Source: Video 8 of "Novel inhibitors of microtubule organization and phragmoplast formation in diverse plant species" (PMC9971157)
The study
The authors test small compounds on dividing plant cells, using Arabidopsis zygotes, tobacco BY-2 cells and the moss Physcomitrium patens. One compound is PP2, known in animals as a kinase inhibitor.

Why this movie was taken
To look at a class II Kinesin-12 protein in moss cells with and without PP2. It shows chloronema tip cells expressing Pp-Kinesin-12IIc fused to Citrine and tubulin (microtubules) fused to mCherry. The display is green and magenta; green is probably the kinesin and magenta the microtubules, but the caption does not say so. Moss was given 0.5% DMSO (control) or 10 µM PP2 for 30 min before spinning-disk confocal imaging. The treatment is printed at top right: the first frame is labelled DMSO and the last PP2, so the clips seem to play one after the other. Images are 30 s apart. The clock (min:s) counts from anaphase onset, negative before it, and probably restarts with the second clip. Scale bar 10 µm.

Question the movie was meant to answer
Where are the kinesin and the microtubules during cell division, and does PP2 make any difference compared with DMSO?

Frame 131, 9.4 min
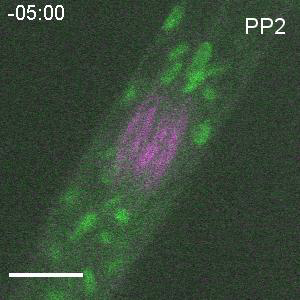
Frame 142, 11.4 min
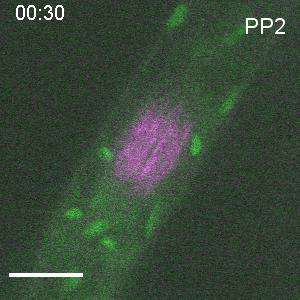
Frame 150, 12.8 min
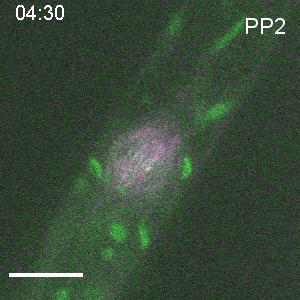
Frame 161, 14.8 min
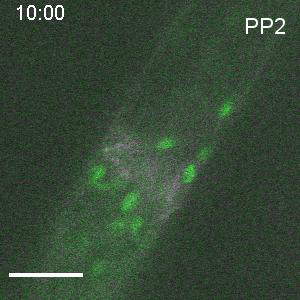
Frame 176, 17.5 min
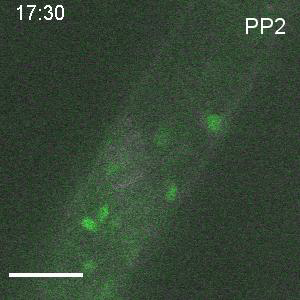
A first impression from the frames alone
PP2 separates the motor's post-anaphase microtubule binding from its concentration at the midzone. Seen: Kinesin-12IIc signal is not evident on the spindle at 0:30, rises over the array from about 1:30 to 2:30, then follows the tubulin bundles until both fade, with no midzone line. The control motor also lies faintly along bundles at about 2:00, then collapses into dots by 2:30-3:00 and a line by 6:00. Inference: the post-anaphase switch that permits binding (perhaps falling CDK activity) still works on time, while walking to, or capture at, antiparallel plus-end overlaps fails. The PP2 motor looks held in a normal but brief intermediate state. Missing overlaps would give the same picture as a stalled or unretained motor.

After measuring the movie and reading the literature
PP2 leaves the motor spread along microtubules
In the one moss cell shown with the inhibitor PP2, a division motor arrived on the microtubules about when it did in the one control cell, but stayed spread along them instead of gathering in a thin line at the middle; why is untested.

What is missing comes first. There is one PP2 cell and one control cell with this motor, and no overlap marker, photobleaching, motility assay or z-stack. Every causal statement is therefore inference.

Class II Kinesin-12 motors normally end in a sharp line where plus ends of the two halves of the phragmoplast meet. In the control cell green lies faintly along bundles at about 2:00 after anaphase onset, forms dots at 2:30 and a broken line by 3:00.

The PP2 cell makes the first step but not the second. Green over the array is steady to 1:00, then rises from 10 to 33 by 4:30 while tubulin falls from 72 to 57; the ratio goes from 0.14 to 0.58, then 0.89 at 8:30. Constant bleed-through does not fit, since the bright metaphase spindle has little green structure. Onset matches the control within about a minute. No line appears: the peak-to-median ratio is at most 1.32, against 2.9 in the control.

Some results weaken this. The trends are not opposite in every frame; bundle following is clear only from 2:30; cross-frame correlation is ambiguous; raw overlap is worthless because empty background correlates at 0.7. At 4:30 green is more central than tubulin (1.22 against 1.05), and bright specks occur at about 3:30-5:00, so some focusing may survive.

The observation holds in 1 of 1 cell. The interpretation is partly supported: association without a midzone line is seen; failed walking and a CDK switch are untested. Failed capture is the leading account, because MAP65-3 is needed for PAKRP1 at the midzone in Arabidopsis and PP2 prevents a proper phragmoplast. Over-stable binding of an under-phosphorylated motor is a live rival, given PAKRP1(Ala), and array collapse may contribute.

Other movies give 0 clear repeats in 3 testable. PAKRP1 stays off the early array under PP2, which speaks against a rule for the whole class; PAKRP1L gives at most a weak haze; V6 shows no signal.

The paper reports the lost midzone accumulation and prints a whitish array in Fig 4B without comment or plot. It calls moss consistent with tobacco, which is true for the missing line; the spread signal looks different, though motor and expression differ too. Related work already links crosslinker or kinase loss to unfocused midzone proteins. What remains new is small: the timed loading in one cell. More PP2 cells with z-stacks and a MAP65 marker would decide.

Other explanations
1. Direct motor defect: under-phosphorylated motor binds too stably and cannot walk or turn over. For: phospho-blocked PAKRP1(Ala) merges with cortical microtubules and PP2 lowers Nt-KIN12A phosphorylation. Against: Asp form is not rescued; Ala was overexpressed; moss phosphorylation unmeasured; PAKRP1 under PP2 does not spread on the early array. About 25%.
2. Secondary to array collapse. For: major axis 109 to 66 px. Against: control has dots by 2.5 and a line at 3.0, before most of the shortening. About 18%; overlaps the leading account.
3. Tilted or out-of-plane plate. For: single view, the microscope was used at 2.5 um z-steps, array reorients late. Against: streaks parallel to bundles. About 8%.
4. Bleed-through, scaling, video compression. Against: red falls overall while green rises; bright metaphase bundles give slope 0.03-0.16. Compression may inflate fine overlap. About 4%.
5. Cell-to-cell variation: n = 1 per arm, cannot be excluded for the spread motor.

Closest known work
Nearest: PMC9971157 (source, opened): same cell, same loss of the line; Fig 4B already prints the whitish array. Left as new: the timed rise matching control, and its contrast with tobacco PAKRP1. Its PAKRP1(Ala) result is related but interphase, overexpressed, without PP2.
PMC6747500 (review, opened by passages): PAKRP1 midzone association abolished without MAP65-3; different species and cause.
PMC13323771 (EMBO J 2026, opened by passages): class II Kinesin-12/RAB-A2a/TIO; likens PP2 to tio loss and speculates that PP2 blocks TIO; no moss motor loading seen in the passages.
PMC11074315 (Nat Commun 2024, opened by passages): in aur1 aur2, MAP65-3 is diffuse across the midzone and Kinesin-12A shows consistent dynamics; a midzone still forms.
Ho 2011 and Miki 2014: not opened; Miki 2014 is the key unread moss reference.

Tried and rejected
Raw pixel correlation: empty background gives about 0.7. Cross-frame correlation: low and overlapping before and after. FWHM as proof: unreliable on flat profiles. 'Walking fails': possible residual central bias and unexamined bright specks. Tobacco movies as replicates: PAKRP1 contradicts, PAKRP1L only weakly similar. In a check masks shrink onto the bright centre, and V5 frame 5 and V4 frames 203-220 give small or displaced masks, so late ratios are rough. Automatic scale-bar detection found nothing.

